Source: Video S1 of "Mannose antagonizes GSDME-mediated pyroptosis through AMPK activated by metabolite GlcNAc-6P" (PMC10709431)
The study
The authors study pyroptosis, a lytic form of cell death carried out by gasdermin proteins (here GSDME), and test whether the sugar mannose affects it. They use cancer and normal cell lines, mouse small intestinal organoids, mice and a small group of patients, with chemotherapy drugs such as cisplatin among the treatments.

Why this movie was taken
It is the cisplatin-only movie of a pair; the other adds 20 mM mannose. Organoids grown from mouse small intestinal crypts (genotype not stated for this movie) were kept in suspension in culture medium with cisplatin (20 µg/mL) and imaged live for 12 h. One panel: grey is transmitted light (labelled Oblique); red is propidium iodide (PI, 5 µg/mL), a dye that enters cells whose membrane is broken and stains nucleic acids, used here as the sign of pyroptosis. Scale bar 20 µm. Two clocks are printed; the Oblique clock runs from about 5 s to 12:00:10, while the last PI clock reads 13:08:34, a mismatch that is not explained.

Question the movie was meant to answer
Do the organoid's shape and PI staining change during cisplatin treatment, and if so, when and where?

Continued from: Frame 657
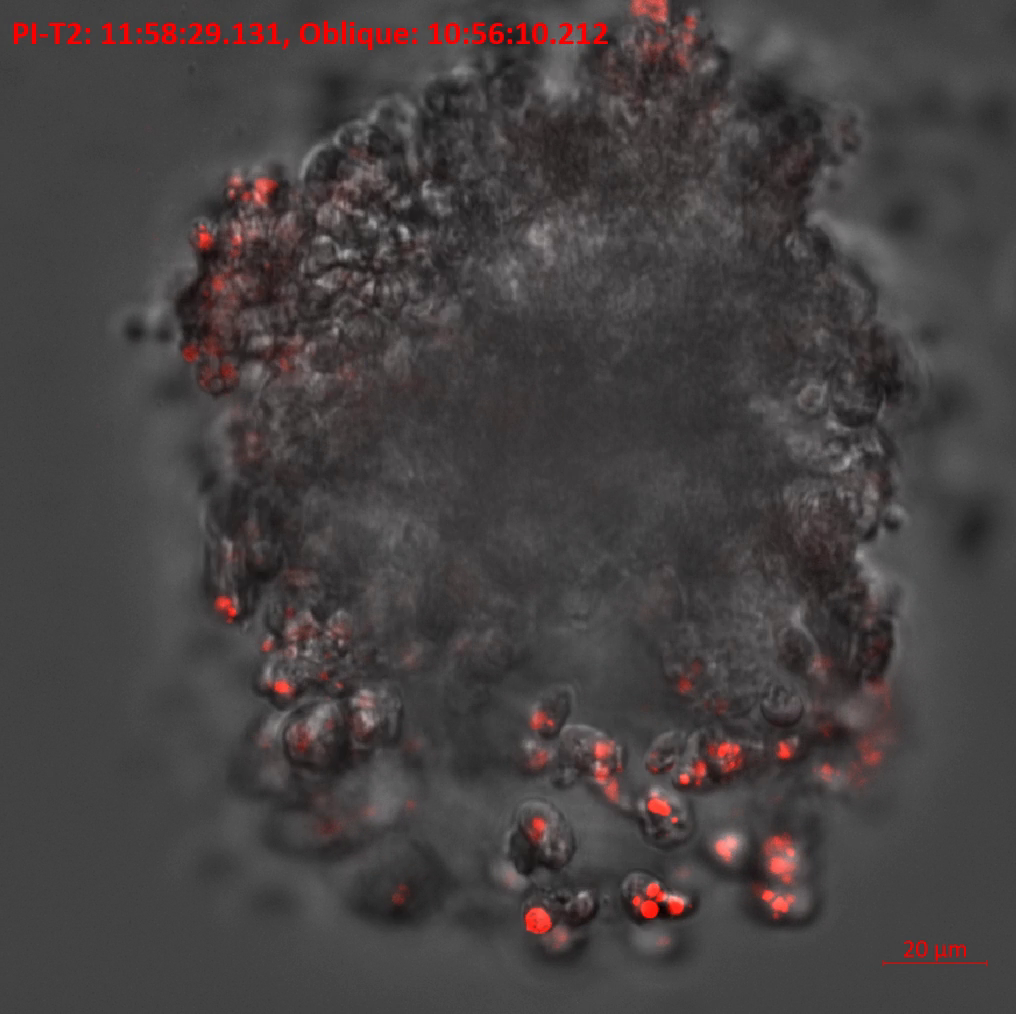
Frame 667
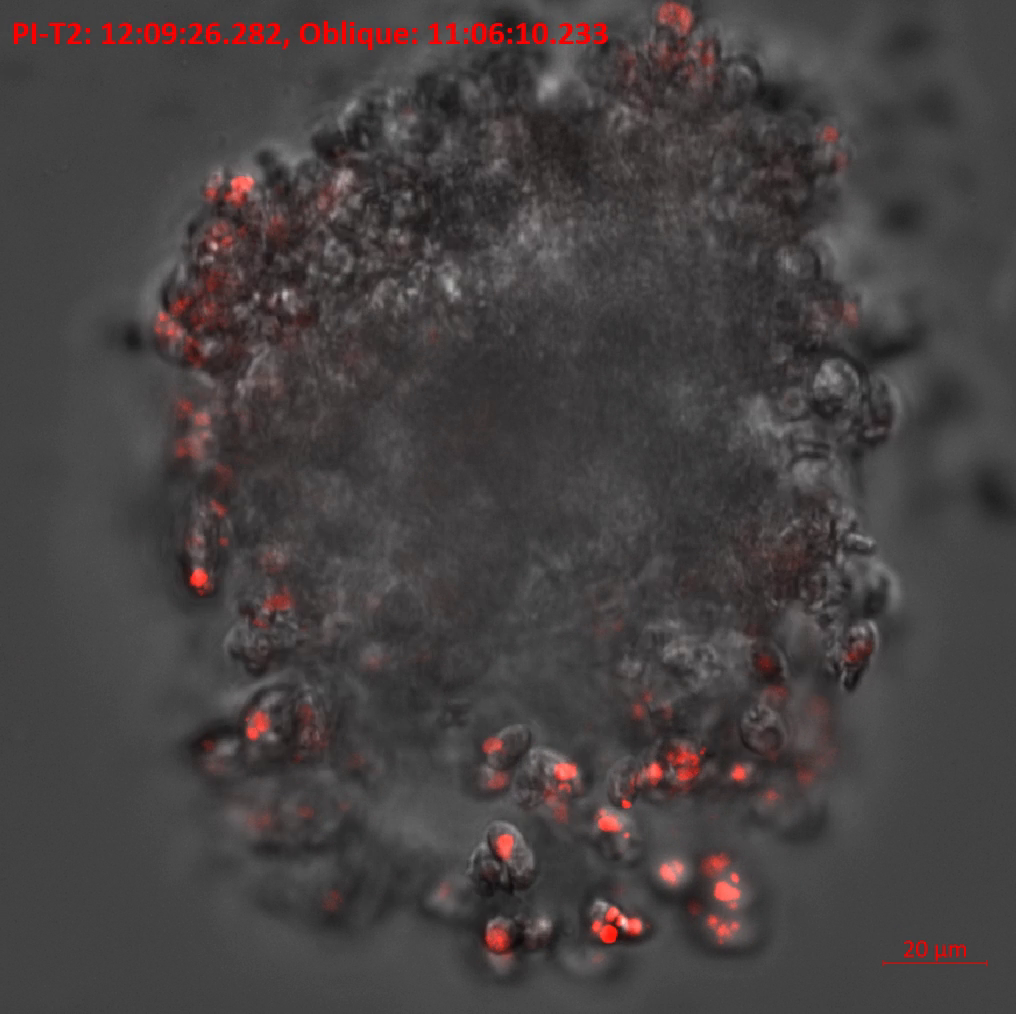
The detached basal cells now look like stable remains, already leaky and drifting together rather than bursting anew. Most keep their PI pieces and outlines for the full ten minutes, so their dye is not a passing focus effect. One lobed body, about 11-14 µm across, keeps PI confined to a single lobe, fitting a condensed nucleus beside nucleus-free blebs, though closely stuck fragments could look the same. Blebbing of this kind is typical of apoptosis and may precede lysis.

On the lower flank, two nearby bodies with little or no PI at 10 h 56 min on the Oblique clock become clearly marked by 11 h 4 min. New rupture is possible, but neighbouring PI blurs as they sharpen, so rolling may explain part of it. PI also brightens in a large rounded body at the opposite basal corner by 11 h 6 min, with the same uncertainty.

Higher on the flank, sharp, rounded cells about 9 µm across remain PI-free, so rounding and loosening still do not always mean membrane failure. The core stays PI-poor, without general swelling.

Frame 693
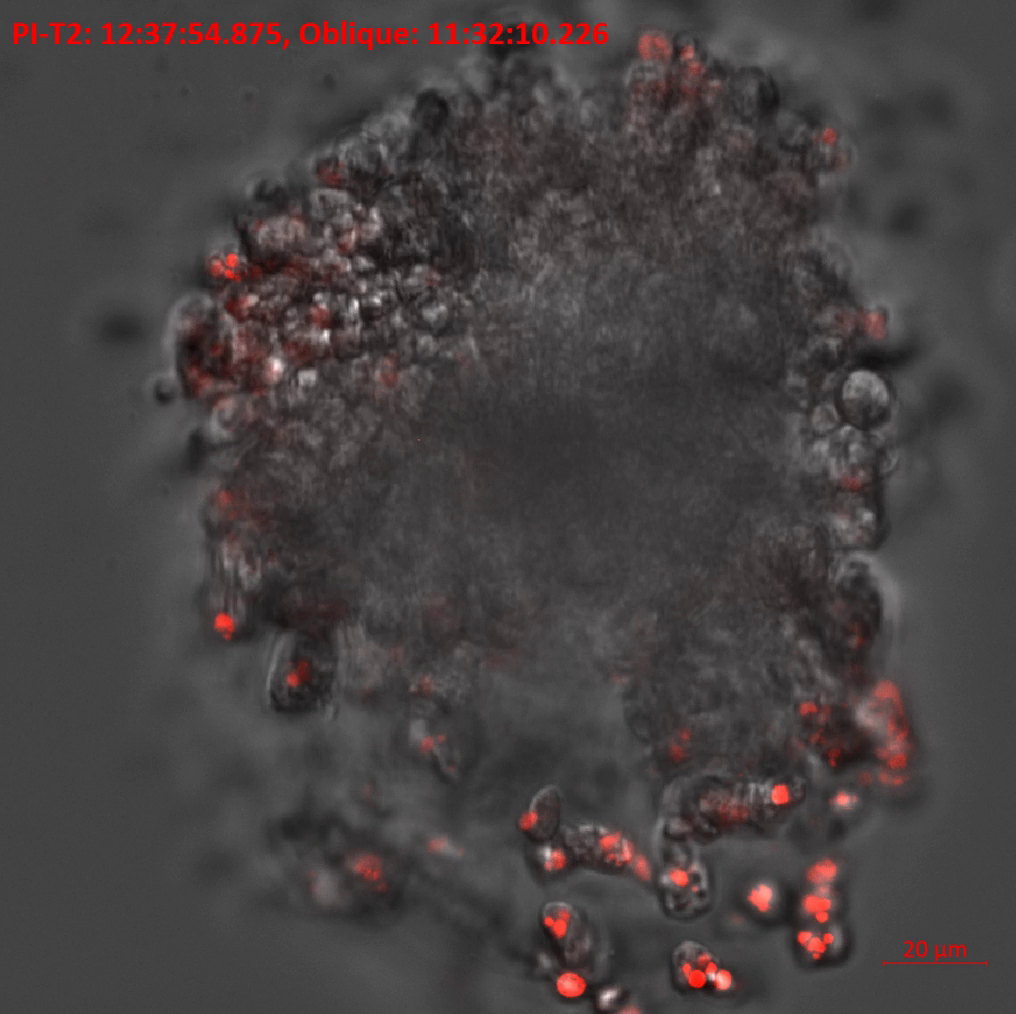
Cell remains are still being loosened from the base, while some rounded surface cells stay intact to PI. On the flank opposite the PI-rich chain, a smooth, round, refractile cell about 10 µm across is distinct from the start of the interval and excludes PI through 11 h 32 min on the Oblique clock. Rounding is therefore not followed by immediate rupture, and this cell shows no progressive ballooning.

On the lower flank, a body about 12 by 16 µm has a visible outline but no clear PI from 11 h 18 min to 11 h 28 min, then contains a small marked patch by 11 h 30 min. Its membrane may have just failed, but a PI-marked body occupied nearly the same place at 11 h 16 min, so turning or refocusing could explain both changes.

The basal remains drift together, keeping most of their PI pieces. PI-marked tissue at the adjoining corner sharpens gradually, probably largely through rolling. The core stays PI-poor, and the visible outline does not enlarge.

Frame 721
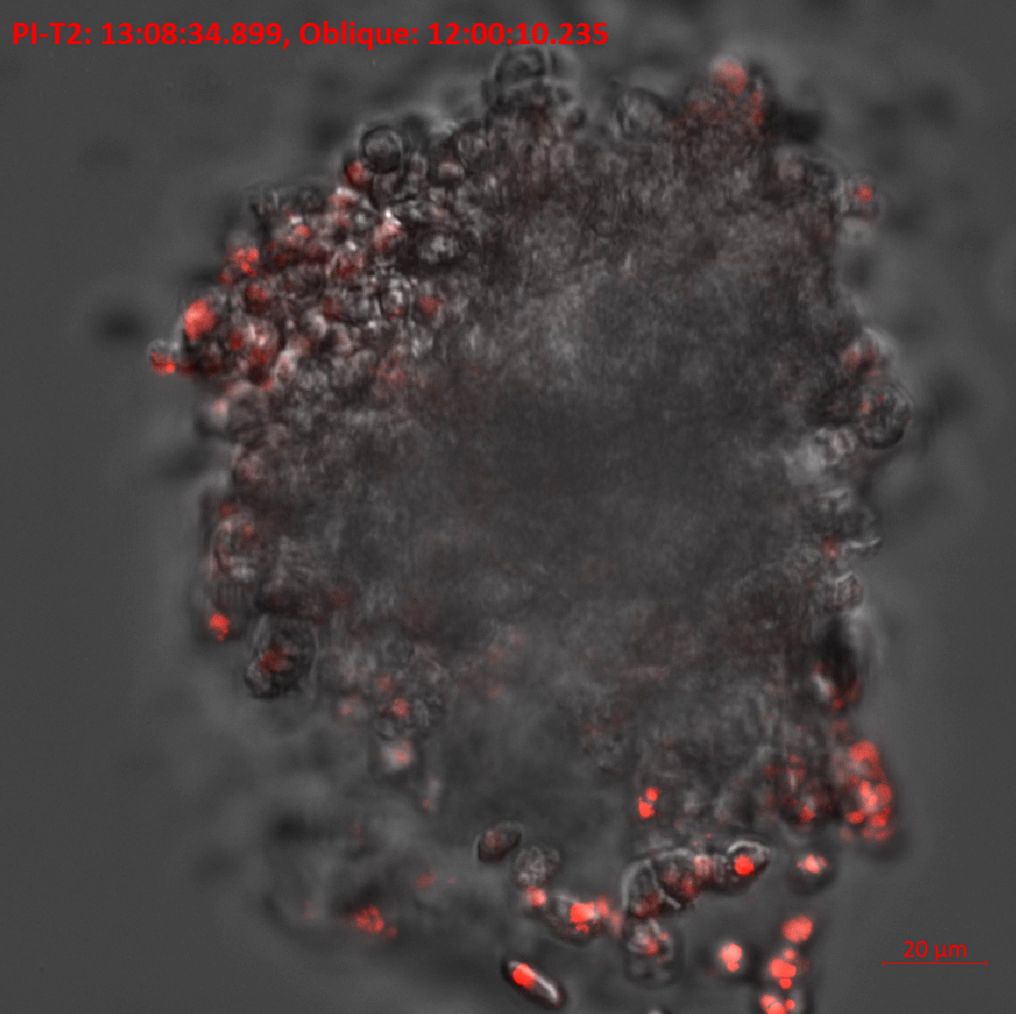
Cells on the PI-rich flank continue to loosen and probably lyse as the recording ends. A bright, roughly 6 µm PI body appears at its outer edge by about 11 h 40 min on the Oblique clock, and PI-marked bodies then become more distinct among the rounded cells behind it, so that the marked area there roughly doubles by 12 h. New rupture probably contributes, although shifting focus also sharpens cell outlines there.

Other surface cells resist longer. Rounded cells about 8-10 µm across near the tip exclude PI. The smooth cell on the opposite flank changes at about 11 h 42 min: it turns from refractile to granular, widens from about 10 to 12 µm and shows a few weak, separate PI points until the end. Its membrane may be failing more than half an hour after it was first seen round, but the signal is faint and focus shifts at the same time. The basal remains drift together. A compact PI pair emerging inside the lower flank by 11 h 46 min moves with them and was faintly visible before, so refocusing may explain its brightening.

Over 12 h, the organoid has lost much of its surface cohesion through staggered cell death without bursting as a whole. Its core remains PI-poor, which does not prove survival, and PI alone cannot establish GSDME-driven pyroptosis.

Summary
The organoid is a sealed gut epithelium whose dividing crypt cells are especially vulnerable to cisplatin's DNA damage. Elsewhere, such damage can activate caspase-3, which cuts GSDME into pore-forming fragments. Neither step is visible here; PI reports only membrane rupture.

Through about 3 h (Oblique clock), the epithelium keeps a smooth outline with sparse PI, mostly in the bud. Rounded, mostly PI-negative bodies appear on the bud from 3 h 44 min and multiply by 6 h. After scattered earlier spots, leakage spreads along the bud's outer wall from about 6 h 30 min, to the body flank from 7 h and a basal corner by 8 h 10 min. At about 8 h 30 min, rolling exposes a badly damaged base. From 9 h, cells loosen and PI-marked clusters extend; by 12 h the surface is a loose mass of intact-looking and leaky cells. The core stays PI-poor and no burst is seen. Until 8 h 30 min the outline grows only as rounded cells gather at its rim; later part of the organoid lies outside the field, so its volume cannot be judged. Staggered death of individual cells explains this better than one collapse.

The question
Yes, both change. Shape goes from a smooth, continuous epithelium (opening, 3 h) through surface blebbing or rounding (6 h) to a ragged, loosened surface (9 h 36 min to 12 h). PI-marked area stays near 5-20 µm² until about 6 h 40 min, reaches about 45 µm² by 7 h 12 min and 110 µm² by 8 h 16 min, jumps to about 360 µm² as the organoid rolls (8 h 48 min), and ends near 600 µm². It lies at the bud surface, flanks and base.

The companion organoid given cisplatin with mannose stays at about 10-60 µm² through 11 h and keeps most of its outline, though it also sheds rounded bodies. That fits protection, but it is one organoid each, perhaps displayed differently.

The movie answers the general course clearly, but exact onset and location only partly: rolling and refocusing bring older damage into view and the opening is blurred. The clock mismatch is probably only in the labels, since PI and transmitted-light structures shift in the same frames. One organoid without an untreated control cannot show that cisplatin caused the changes, and PI cannot establish pyroptosis.

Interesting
First, many leaky cells hold PI in separate pieces (10 h 44 min, 12 h), and one body gains a closed PI ring within four minutes (8 h 4 min to 8 h 8 min), as condensed chromatin would. Nuclei may condense and fragment before rupture, suggesting apoptosis that ends in lysis, with or without GSDME; cisplatin-treated HeLa cells reach such lysis without it [PMC12697764]. I am fairly sure of the pieces, but not of the order. Test with a live nuclear dye, a caspase-3 reporter and PI in wild-type and Gsdme-knockout organoids.

Second, rounded surface cells can exclude PI; one did so for about half an hour (11 h 6 min to 11 h 36 min) before turning granular with faint PI points. Cell-cell adhesion may fail before membranes do. I am moderately sure, since bodies without nucleic acid also stay dark. Test with E-cadherin and membrane reporters plus PI, with and without caspase inhibition.

Third, leakage concentrates at the surface and base while the core stays PI-poor. Cells may be shed outward because polarity has reversed, which suspended gut organoids can begin within about 8 h [PMC6391775], or inner cells may survive; depth and dye access could also hide death. My confidence is low. Test with ZO-1 and ezrin staining, cleared-tissue 3D imaging and PI after deliberate permeabilisation.

